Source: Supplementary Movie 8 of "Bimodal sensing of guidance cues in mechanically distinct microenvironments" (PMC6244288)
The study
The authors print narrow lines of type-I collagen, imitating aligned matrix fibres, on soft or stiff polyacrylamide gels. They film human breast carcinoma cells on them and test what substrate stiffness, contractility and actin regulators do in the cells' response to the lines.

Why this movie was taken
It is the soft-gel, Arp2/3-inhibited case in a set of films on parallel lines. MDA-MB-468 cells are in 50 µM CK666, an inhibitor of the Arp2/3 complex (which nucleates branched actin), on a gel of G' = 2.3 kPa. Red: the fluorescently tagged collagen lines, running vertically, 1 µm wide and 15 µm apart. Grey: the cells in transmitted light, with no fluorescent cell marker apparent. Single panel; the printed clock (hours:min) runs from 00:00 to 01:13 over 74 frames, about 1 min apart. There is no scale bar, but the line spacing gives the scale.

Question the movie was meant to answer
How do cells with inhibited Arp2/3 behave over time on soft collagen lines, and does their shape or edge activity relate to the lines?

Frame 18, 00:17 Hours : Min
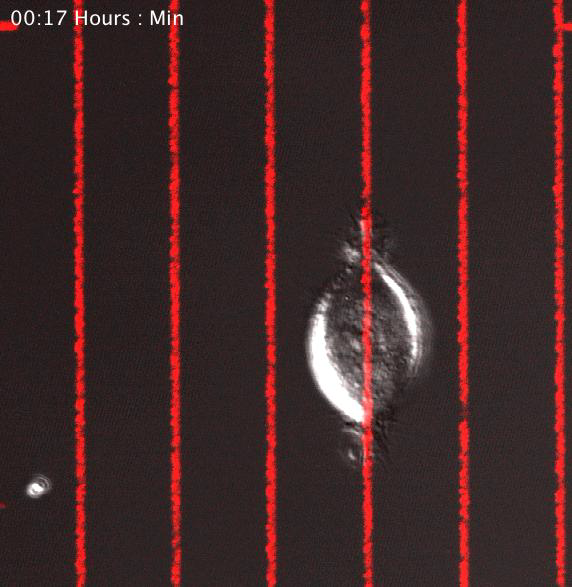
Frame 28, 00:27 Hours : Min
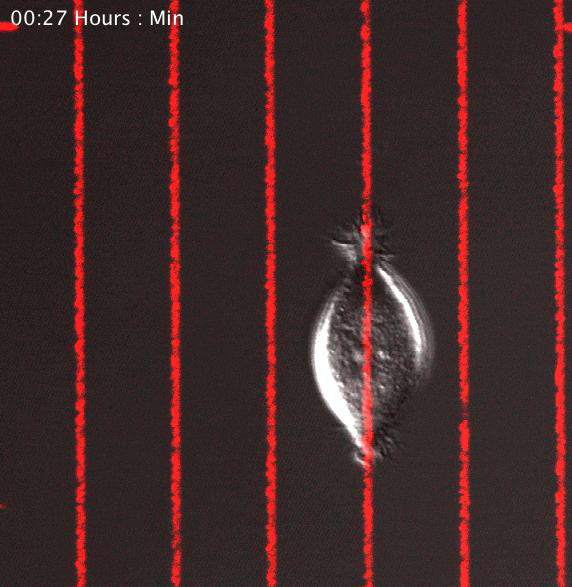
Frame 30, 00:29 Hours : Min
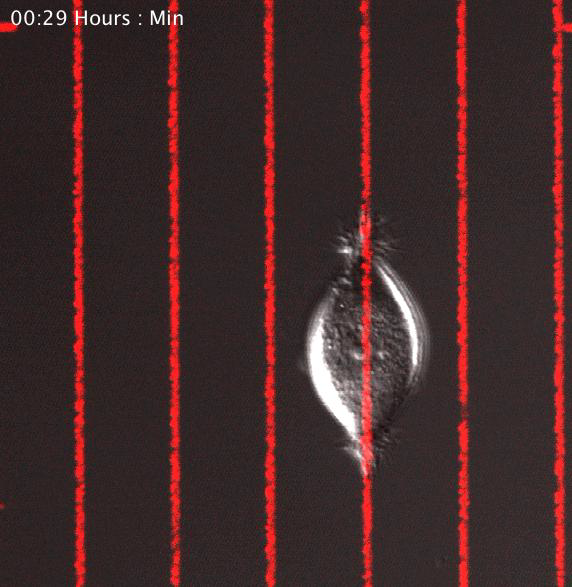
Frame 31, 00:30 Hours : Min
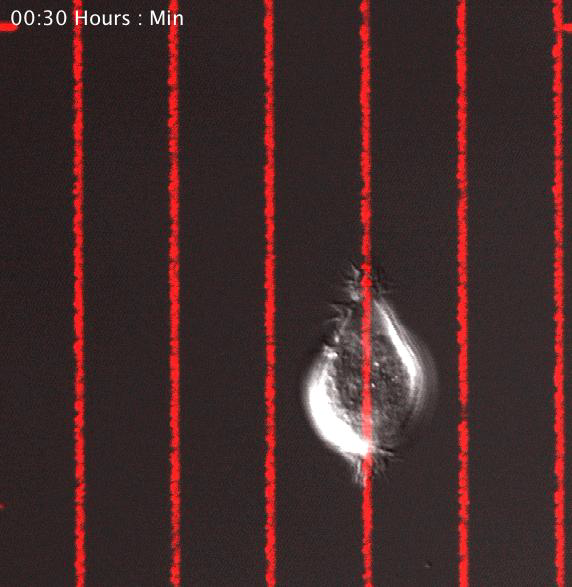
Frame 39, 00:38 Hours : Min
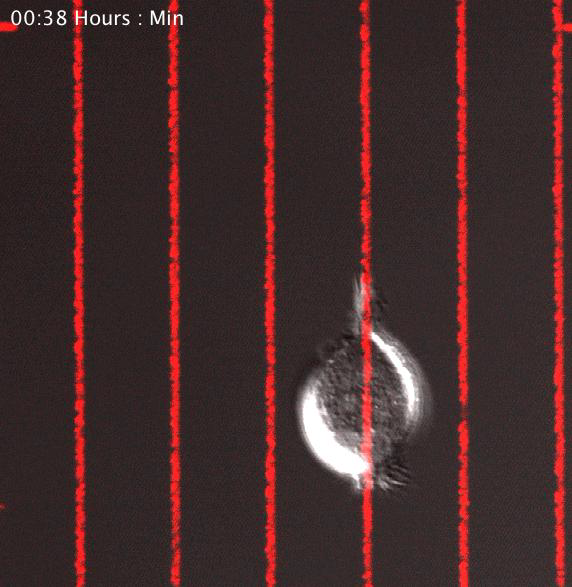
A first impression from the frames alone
Net movement by repeated slipping of one end, without a broad lamellipodium. Seen: the same pole fails at 00:30, 00:35–00:37 and 00:54, while the opposite tip holds or advances, and the body ends about 14 µm along the line. Most body displacement comes in the abrupt slips. Inference: unequal anchorage turns symmetric contraction into directed movement, an adhesion ratchet. This differs from the simple expectation that Arp2/3 inhibition on soft gel just blocks spreading. It is unexplained why the weak end stays weak after each regrowth; local collagen density, older adhesions at the other end or retained cell polarity are all possible.

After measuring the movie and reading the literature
Gripping cell inches along as one end slips
In one filmed cancer cell with its branched-actin machinery inhibited, the same end lost its grip on a soft collagen line three times out of three, twice after visibly stretching the line by 1 to 2 µm, while the other end kept its place, and the cell ended about 15 µm further along.

First, what could not be tested. This is one cell in the only film of Arp2/3 inhibition on soft lines, so whether the same end tends to fail in other cells is unknown. Adhesions and myosin were not imaged. A test of equal load at the two ends was run and came out weak.

What is seen is clear. The cell sits on one collagen line with a small ruffling tip at each end. In 3 of 3 large slips the upper tip failed, recoiling about 7, 5 and 14 µm, mostly within one frame, while the lower tip moved 1-3 µm outward. The body ended 14.6 µm along. The slips carry 16.4 µm of body movement and everything else -1.8 µm. The lower tip makes its own ground mainly by creeping at 0.22-0.26 µm/min between slips, apart from a short backward stretch. After the third slip it stalled and the failed end regrew 6.7 µm, so the direction is not fixed.

The collagen line itself records the load. Under the upper pole it is drawn inward by 2.0 µm before the first slip and 1.0 µm before the third, and returns to within 0.1 µm of rest; at the second slip the return is partial. The neighbouring line does not move. I take the slips to be adhesive failures under contractile load, an inference from this strain. Drift, splicing and flow do not fit.

Ahead of the lower tip the collagen is also pulled inward. It relaxes briefly around the first slip, though one track had relaxed a frame early, and changes at the later slips are within scatter. Equal load with unequal grip is therefore expected from force balance but not shown. Three of three at one end happens by chance one time in four, a regrown end may be weak simply because it is young, and the collagen signal is slightly lower on the failing side, within scatter. A lasting weaker end is possible, not established.

Nothing ties the behaviour to Arp2/3. Single one-ended releases occur in 2 of 5 other movies, both without the drug; repeated slipping occurs in 0 of 5.

The authors' caption already names the failures, and Fig. 4 plots the suppressed spreading. Supplementary Fig. 5 omits this condition. I found no mention of net travel or line recoil in the passages read, but Supplementary Figs 2 and 4 and Fig. 6 were not opened. The only paper I opened is the source; stick-slip movement on lines is, from memory, already published. This is a new case of a known kind.

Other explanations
(1) Chance, or memory of the previous slip: 0.25 for three of three at either end if random; a newly regrown end may also fail again only because its adhesions are young. About 0.35, not excluded.
(2) Ordinary front/rear crawling with episodic rear release: creeping front at 0.22-0.26 µm/min; against, the stalled front and rear regrowth after slip 3. About 0.4, and it overlaps with the best explanation.
(3) Weaker collagen on the failing side: 1656±332 against 1862±196, 8-bit display; failures happened at three positions (tips at about 217, 240, 264 px), which speaks against one bad spot but not against a gradient. About 0.15.
(4) Flow or contact by floating cells: none touches the cell at frames 31, 37 or 55, and collagen strain builds for 30 min before slip 1. About 0.03.
(5) Stage jump, splice or focus change: neighbour lines do not move and the other tip holds. About 0.01.
(6) Generally weak adhesion from drug or light damage: cannot be separated. About 0.15 as a contributor.

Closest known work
Opened: only PMC6244288 (source, in passages). Same movie; the failures are named. Left as new against it: the count of same-end failures, the net travel, and the collagen load-and-return.

Seen as title and opening only, not opened: PMC11062138, review of migration on 1D micropatterns; PMC9395190, oscillating force dipoles giving net 3D motion; PMC5863766, rear-driven migration start; PMC7153896, microlane migration; PMC6345402, motor-clutch mechanics on compliant gels; PMC3669322, adhesion and compliant-substrate model. The general idea, rear release or competing ends giving net motion, is the same; cell, drug and soft line were not compared.

Recalled, searched by title and not found: Hennig et al., Sci Adv 2020, stick-slip adhesion and symmetry breaking on one-dimensional lines. Probably the nearest result; not read, so it is a lead only.

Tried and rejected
Phase correlation of line blocks was unstable and replaced by mean-removed cross-correlation with neighbour-line controls. Tracks under the bright lower edge were discarded. The bottom-tip spike at frame 12 is floating debris. Collagen kymographs of Movies 1, 4 and 9 show no obvious recoil, but Movie 1 is unreadable under the cell and no displacement was measured, so they are not negatives. The grey-drift test failed. Rejected: one-end slipping as specific to CK666. Withdrawn: equal load at both ends as a shown result.

